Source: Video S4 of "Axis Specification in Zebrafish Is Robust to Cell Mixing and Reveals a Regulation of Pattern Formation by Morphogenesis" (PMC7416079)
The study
The authors cut all the embryonic cells off the yolk of zebrafish embryos at the 256-cell stage, before the yolk syncytial layer forms, and culture them as explants ("pescoids") in L15 medium with 3% serum. They ask how signalling, patterning and tissue shape develop and relate to each other without the yolk.

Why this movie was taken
To follow signalling activity live alongside explant shape. Three films run one after another, the first introduced by a title card, each of an explant from a different transgenic line: an activin response element driving GFP (Nodal signalling), 7xTCF-Xla.Sia:GFP (canonical Wnt/TCF activity), and a BMP response element driving RFP (BMP signalling). Reporter fluorescence is overlaid on grey bright-field; the red in the last film is presumably the BMP reporter, while the GFP display colours are not stated. Widefield, 10x objective, one frame per 10 min; explants float in narrow agarose wells. Start times in culture and scale are not given; some frames may be repeats.

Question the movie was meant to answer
Where and when is each reporter active in the explant, and how does this relate to its shape over time?

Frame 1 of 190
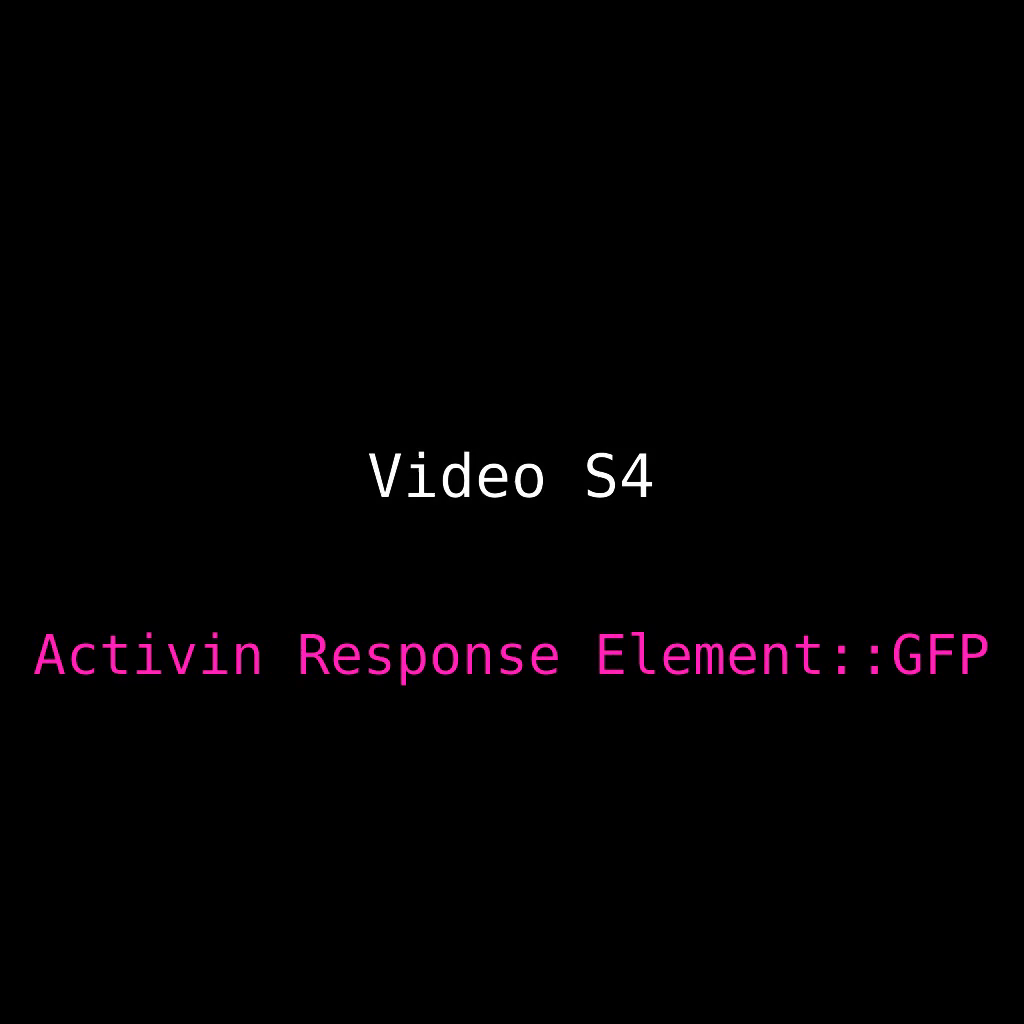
The system is the zebrafish blastoderm cut off its yolk at the 256-cell stage: a ball of deep blastomeres, which should come to be wrapped by the enveloping layer, carrying maternal mRNAs and proteins. In the intact embryo, the yolk syncytial layer forms beneath these cells shortly afterwards and secretes Nodal ligands, which pattern the margin into mesendoderm. Maternal β-catenin, stabilised on the future dorsal side, starts the organizer, while BMP activity is highest ventrally and Wnt8 from the margin posteriorises. Without yolk, the explant must rely on determinants already inside its cells and on signals the cells make themselves.

The first film tests Nodal. Ligand binding to activin-type receptors, with the co-receptor Tdgf1 (Oep), phosphorylates Smad2/3, which acts with FoxH1 on the activin response element to drive GFP. Because GFP must be transcribed, translated and matured, and then persists, its signal trails pathway activity and partly records its history. The key question is whether activity is uniform or confined to one side, and whether that side is where the explant later elongates.

No tissue is visible yet: this title card only names the activin-response-element GFP line, so the explant's starting shape and signalling state remain unknown.

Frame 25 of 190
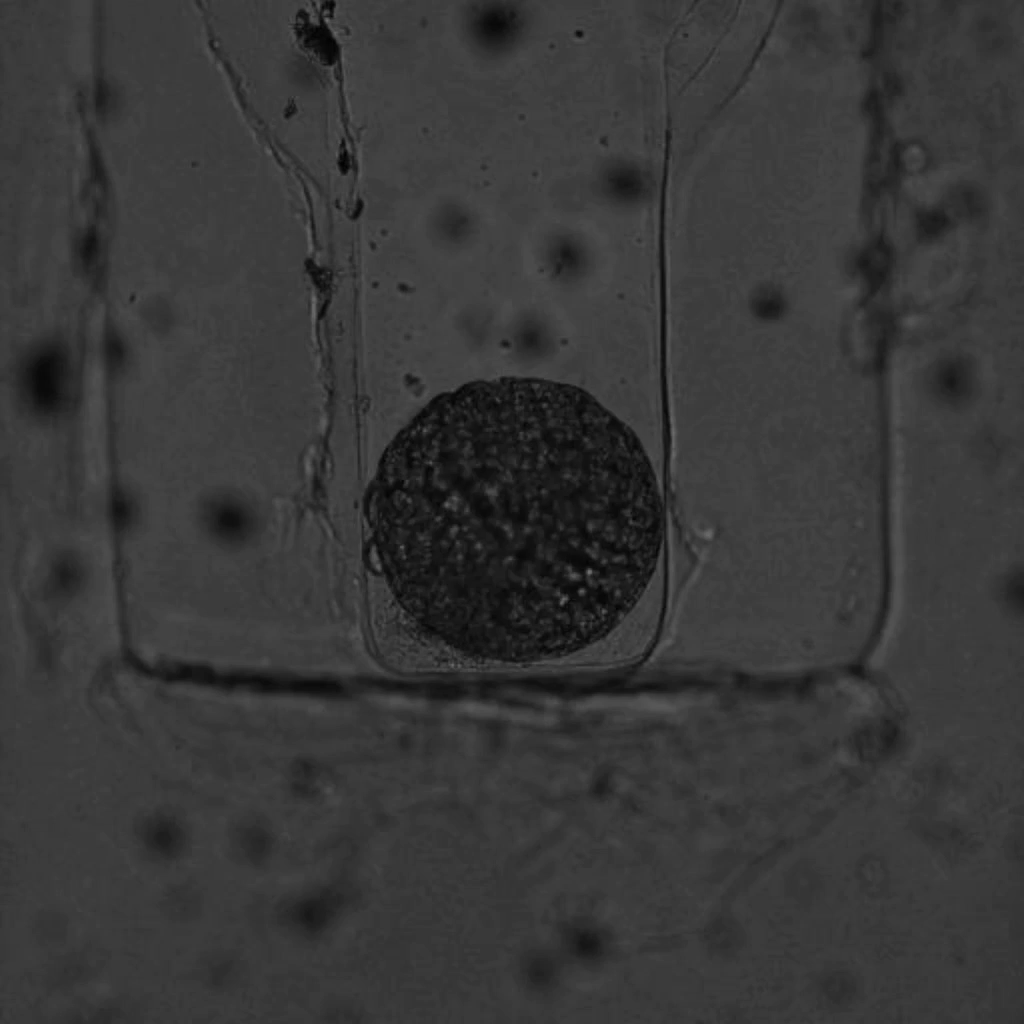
The explant has closed into a compact, nearly perfect sphere, with no cut face and no axis visible in its outline. In such explants, cadherin adhesion between blastomeres and cortical tension in the surface cells round the tissue up like a liquid drop, and the enveloping layer probably spreads over the wound. The sharp, mostly smooth edge fits a sealed surface. The few shallow, clear bulges on one flank may be surface cells that are swelling or being shed, and the fine granules beside it are probably yolk or lysed cells left from the cutting.

No activin-response-element GFP is detectable above the grey bright-field. Nodal output is therefore absent, too weak, or too recent for GFP to have matured; this does not show that Smad2 is inactive. Any asymmetry inherited from maternal dorsal determinants is not yet visible in shape or reporter. The round form thus precedes detectable reporter signal, giving a baseline for later polarity and elongation.

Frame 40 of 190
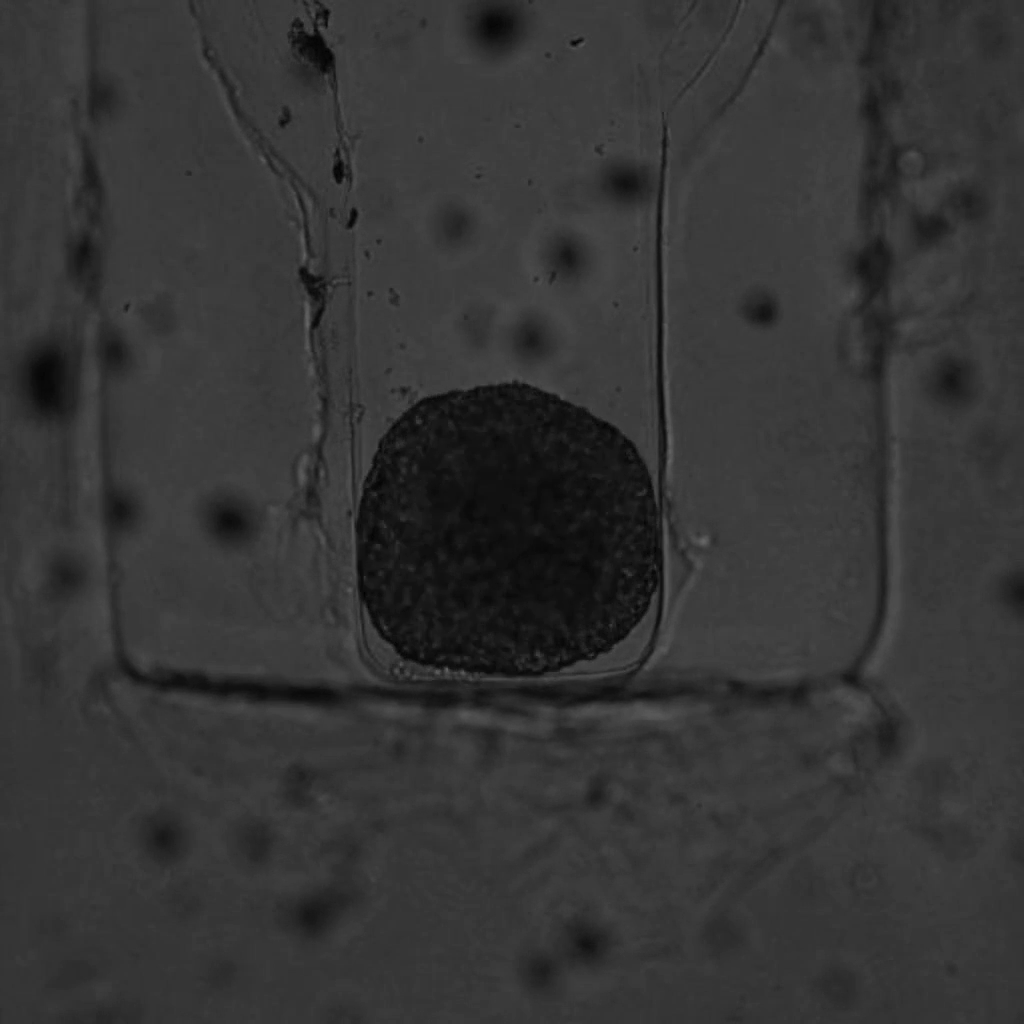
The blastomeres keep dividing without growing, so the explant is now made of many more, much smaller cells. Its coarse mosaic turns steadily finer up to about frame 37, while its diameter grows by only about 2%, as expected for cleavage-type divisions; comparable explants complete their cleavages normally, with cells the size of those in intact embryos (PMC7190352). The centre also turns darker, probably because more cell boundaries and tighter packing scatter light. The flank bulges are gone in the very next frame, and smaller ones come and go elsewhere on the rim until about frame 30. Surface cells rounding up to divide, or blebbing briefly, would do this; one lasting group of dying cells would not.

The sphere holds until about frame 37, then loosens: by frame 40 its sides are flattened and its free upper surface slopes unevenly. Contact with the agarose could flatten the sides, but not the free surface, so the tissue may be starting to deform actively. In intact blastoderms, adhesion drops and the tissue becomes more fluid as doming begins; something similar may happen here. This is not yet elongation. Activin-response-element GFP remains undetectable, so the first shape change precedes visible reporter, though not necessarily Nodal signalling itself.

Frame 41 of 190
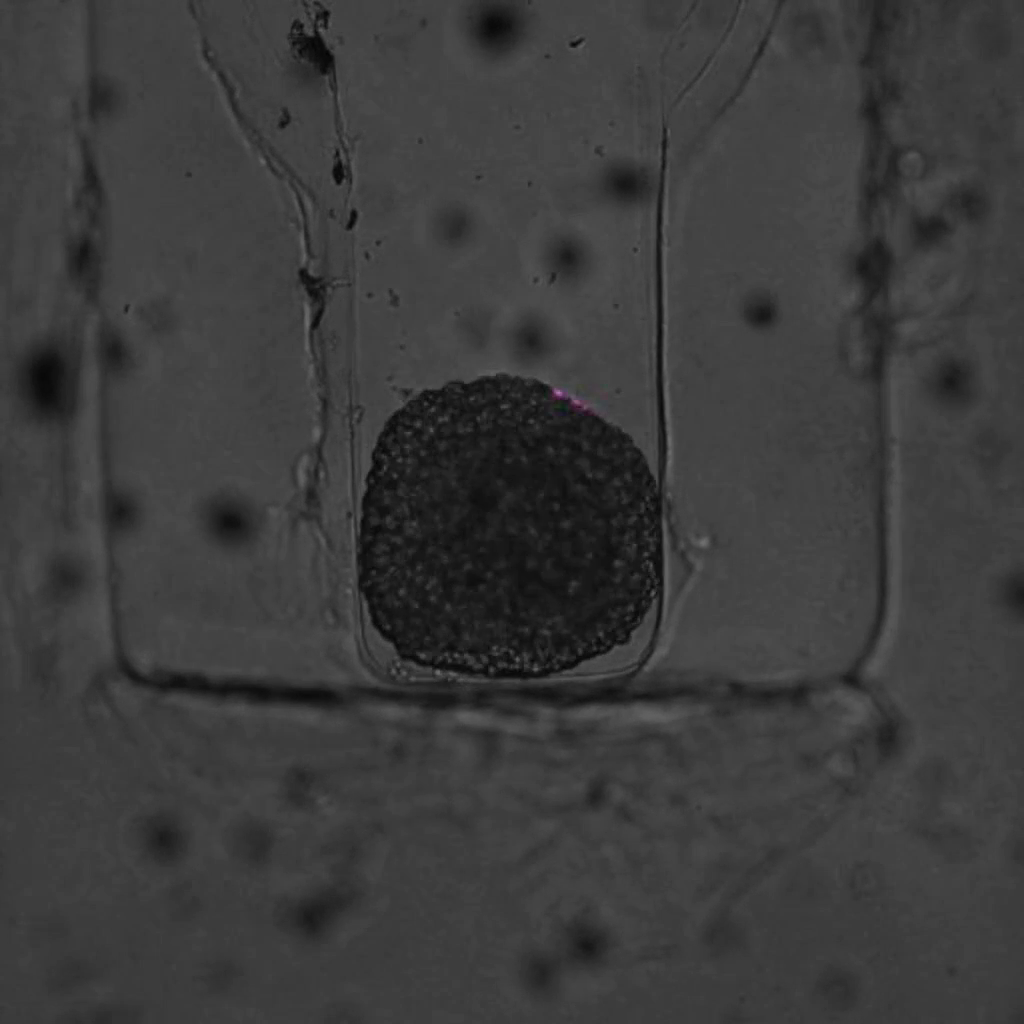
The explant shows no Nodal-response domain that can be trusted yet. A thin fluorescent streak appears along the outer edge of the sloping shoulder, jumping from nothing to bright within one 10-minute frame. Activin-response-element GFP has to be transcribed, translated and matured, so cells switching it on should brighten gradually; a streak that arrives fully bright and hugs the outside of the tissue is more likely fluorescent debris or a shed cell. If it is tissue, only persistence in the same cells could show it. The rest of the explant has no detectable GFP, though the opaque core could hide deep signal.

Without a yolk syncytial layer, a real Nodal source would have to lie in the blastomeres. In similar explants, nuclear phospho-Smad2/3 appears near the wound, which is the former margin, and depends on maternal dorsal determinants (PMC7190352).

The cells also stand out individually and the rim is bumpier, which would fit looser contacts. However, the whole tissue passes about a third more light in this single step, so a change of focus or position could account for much of it. No outgrowth has formed.

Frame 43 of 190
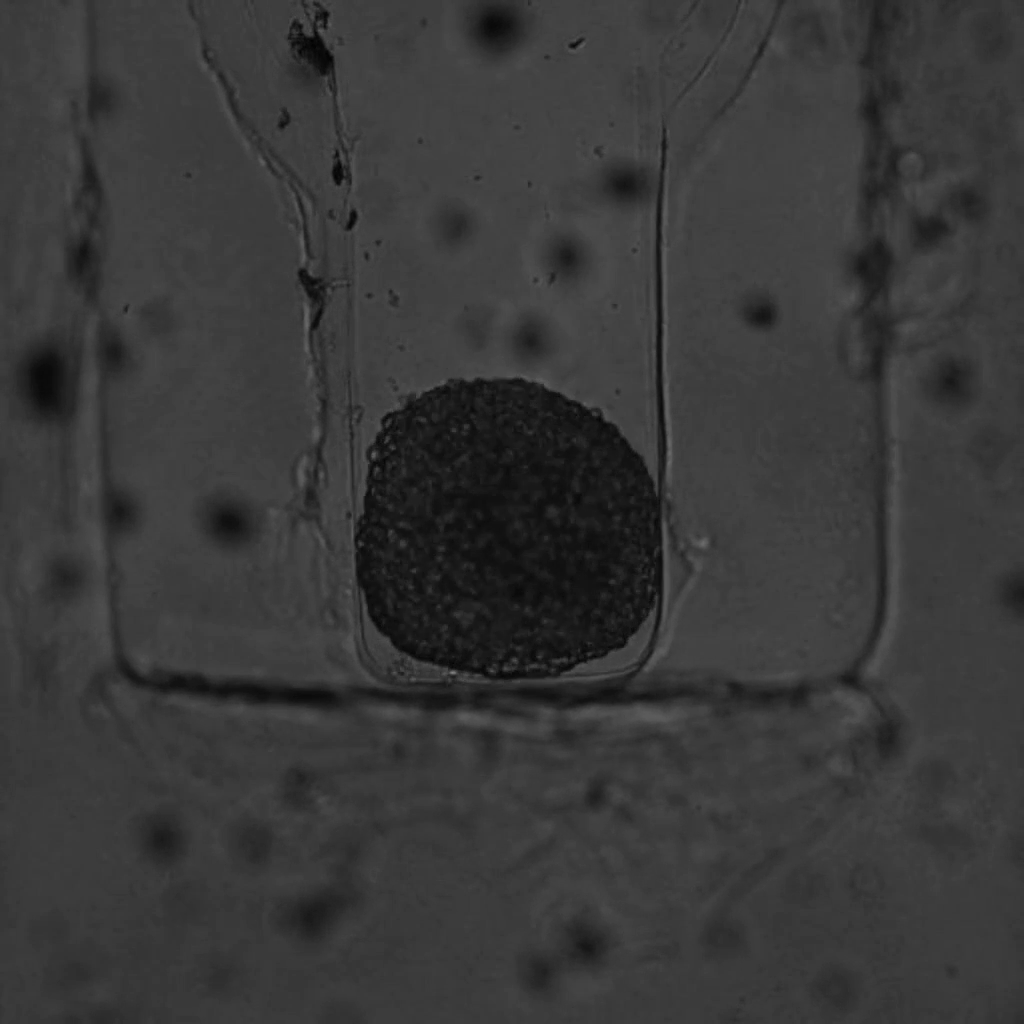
The explant has no sustained, visible Nodal output yet: the fluorescent streak on the sloping shoulder was gone in the next frame, and no activin-response-element GFP is detectable now. GFP normally lasts for hours, so switching off Smad2 could not erase it within 10 minutes. The streak was most likely fluorescent debris or a shed cell drifting past, so it gives no evidence for a one-sided Nodal onset.

The tissue itself keeps remodelling gently. The sloping shoulder has filled out into a more even dome, while small rounded cells stand out along the opposite upper flank. Blastomeres are probably rearranging under surface tension, though slight rolling in the well could also do this. No outgrowth or stable axis has formed, so the loosening of the sphere still precedes any reliable reporter signal.

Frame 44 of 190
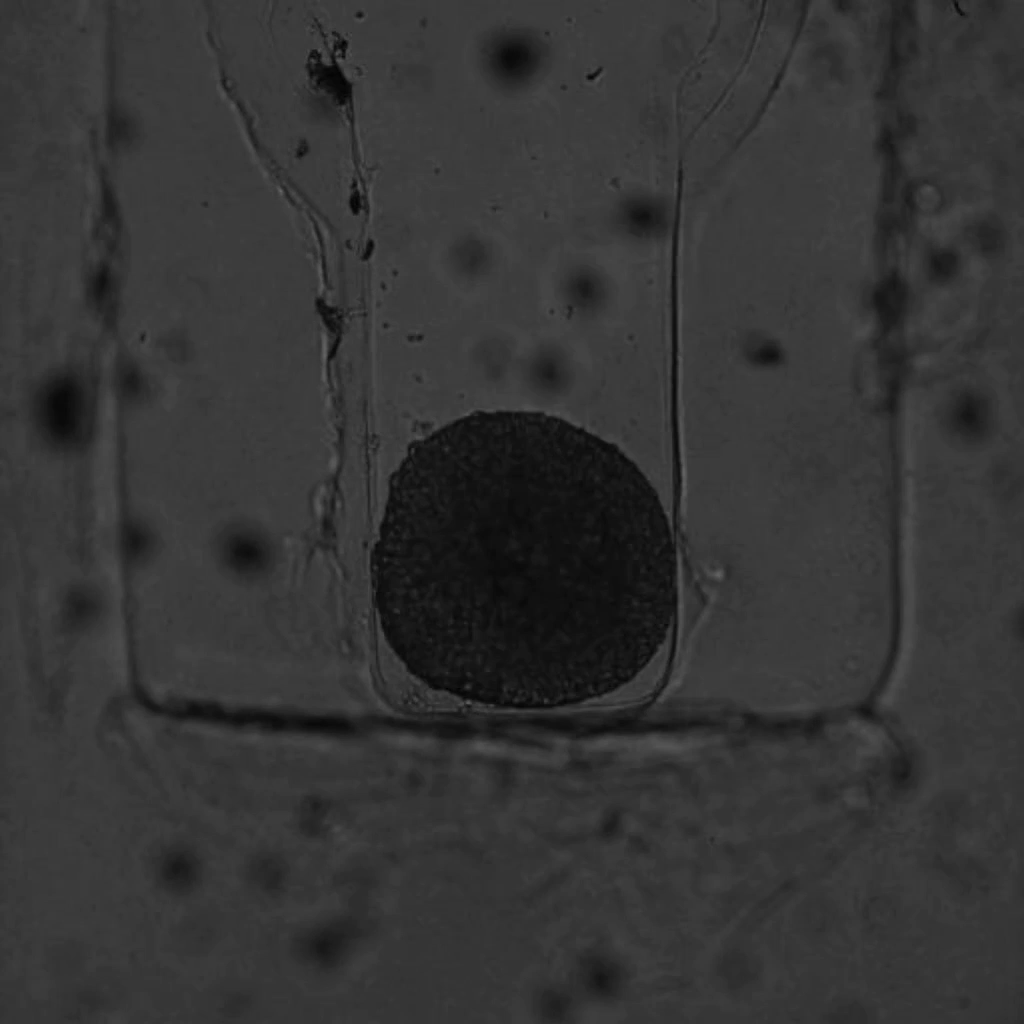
The explant is holding together as a rounded, cohesive tissue. Its rim is smoother and the small rounded cells on the upper flank no longer stand out, while its diameter has fallen by only about 2%. Stronger cell-cell adhesion and surface tension could draw protruding blastomeres flush, and the surface layer may be sealing over them. Further division could also contribute to the finer grain. However, the whole well shifted with the explant in this one step, so refocusing or a break in recording could account for much of the change in texture. The smoothing therefore cannot be timed as a 10-minute compaction event.

The explant has not gone back to its first spherical form: its flanks are still flattened against the sides of the narrow well and its outline is slightly longer than wide. Looser tissue that slumps against the agarose would do this, so the loss of roundness seen since about frame 38 is partly real, even if the sharp relief of single cells was partly optical. No activin-response-element GFP is detectable, and the explant shows no outgrowth and no clear axis.

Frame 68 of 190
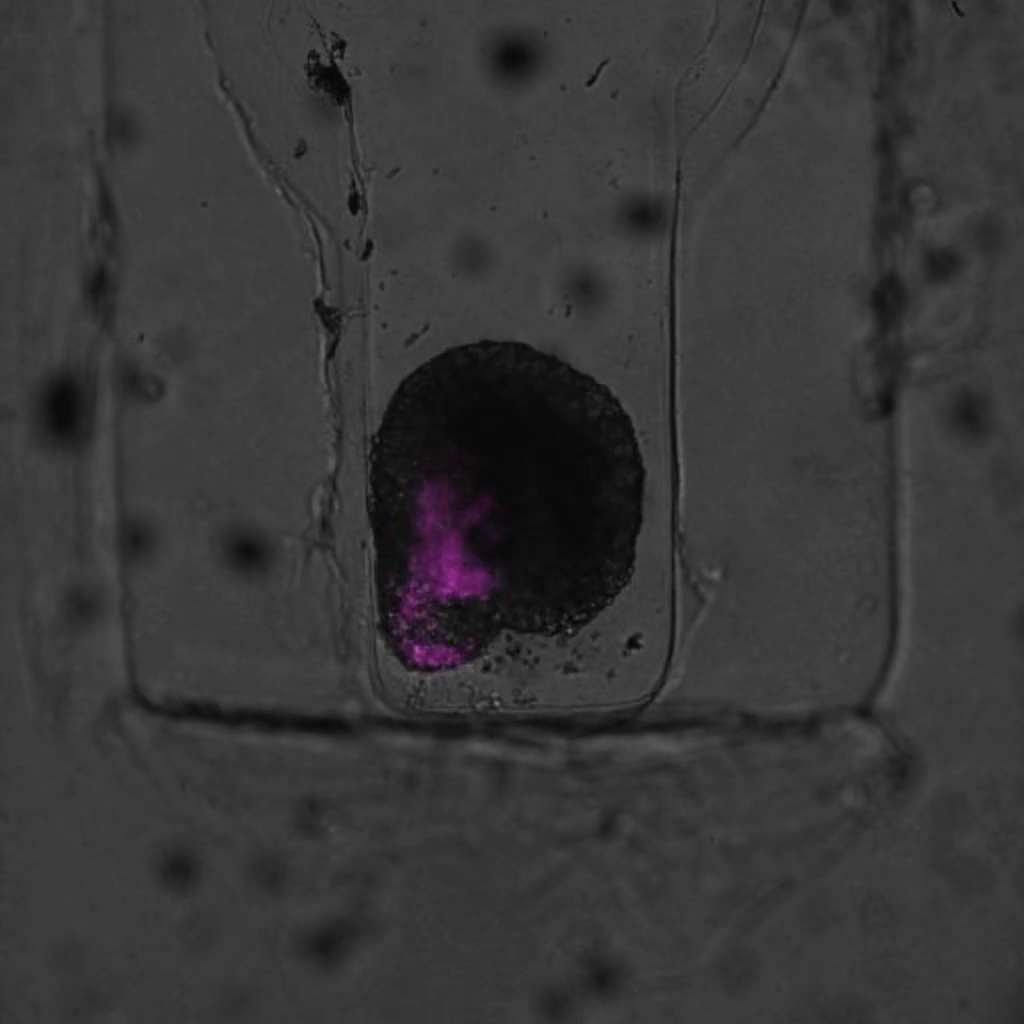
The explant has broken its symmetry: a lasting, one-sided Nodal-response domain forms inside the body, and the tissue beside it then pushes out. Activin-response-element GFP first appears as a faint patch near the lower flank by frame 53, persists, and brightens from frame 56. Over frames 54-64 the body also lifts away from the well floor by about a sixth of its diameter. About 80 minutes after first GFP, at frames 60-61, the cells at the corner beside the patch loosen into rounded, separate-looking cells; a notch marks off a small lobe by 63. Only at 64 does GFP light up at the lobe tip, and by 68 the lobe protrudes further, with a GFP streak running back into the body.

The streak could reflect Nodal inducing its own ligands in neighbouring cells, movement of labelled cells, or both. In other explants, Nodal is enough to induce convergent extension, largely through PCP (PMC7250581), so similar intercalation may drive this lobe. Dim cells between tip and streak suggest mixed responses, although thick tissue could mask signal. Loose granules beside the notch may be shed cells.

The mild loss of roundness came before any visible GFP, but the outgrowth came after it. GFP lags signalling, so Nodal activity probably preceded the lobe, though that does not prove cause.

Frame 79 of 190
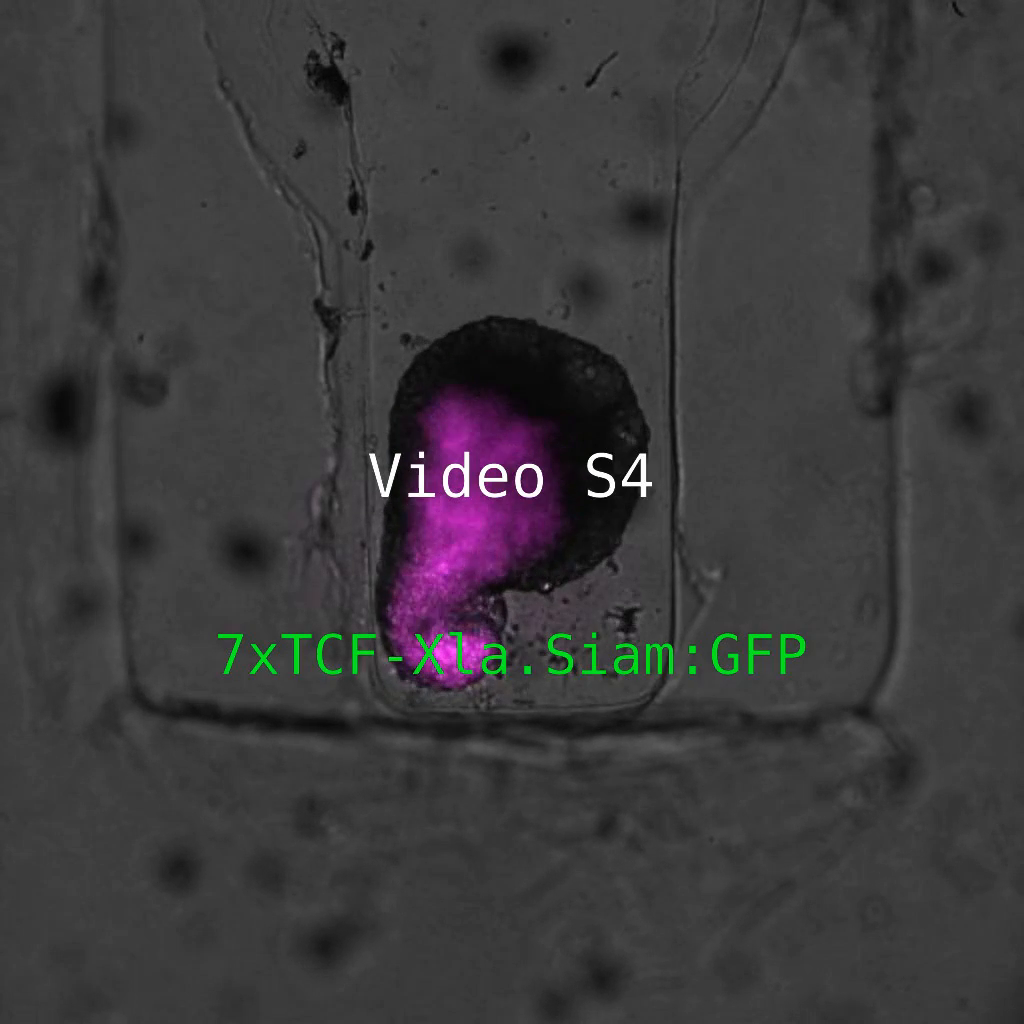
The Nodal-response domain is growing from a streak into a broad wedge that stays polarised, as the lobe becomes a distinct outgrowth. The lettering only introduces the Wnt film; the explant is still the activin-response-element one. GFP spreads through the adjacent half of the body, mostly by frame 73, then mainly brightens, while the far flank stays without detectable signal. Nodal relay, movement of labelled cells inward, or slow GFP build-up in cells already signalling could each produce this; the blurred signal suggests that much of it lies deep.

The notch deepens, a neck forms and the explant lengthens slightly, with the brightest GFP at the lobe tip. This fits Nodal-dependent intercalation of mesendoderm, but cell movements are not resolved, and the nearby well floor may bend or limit the lobe. A weakly labelled pocket persists beside the notch, so not every lobe cell visibly responds. Over these roughly 110 minutes, reporter spread and shaping proceed together, so their order here cannot establish cause.

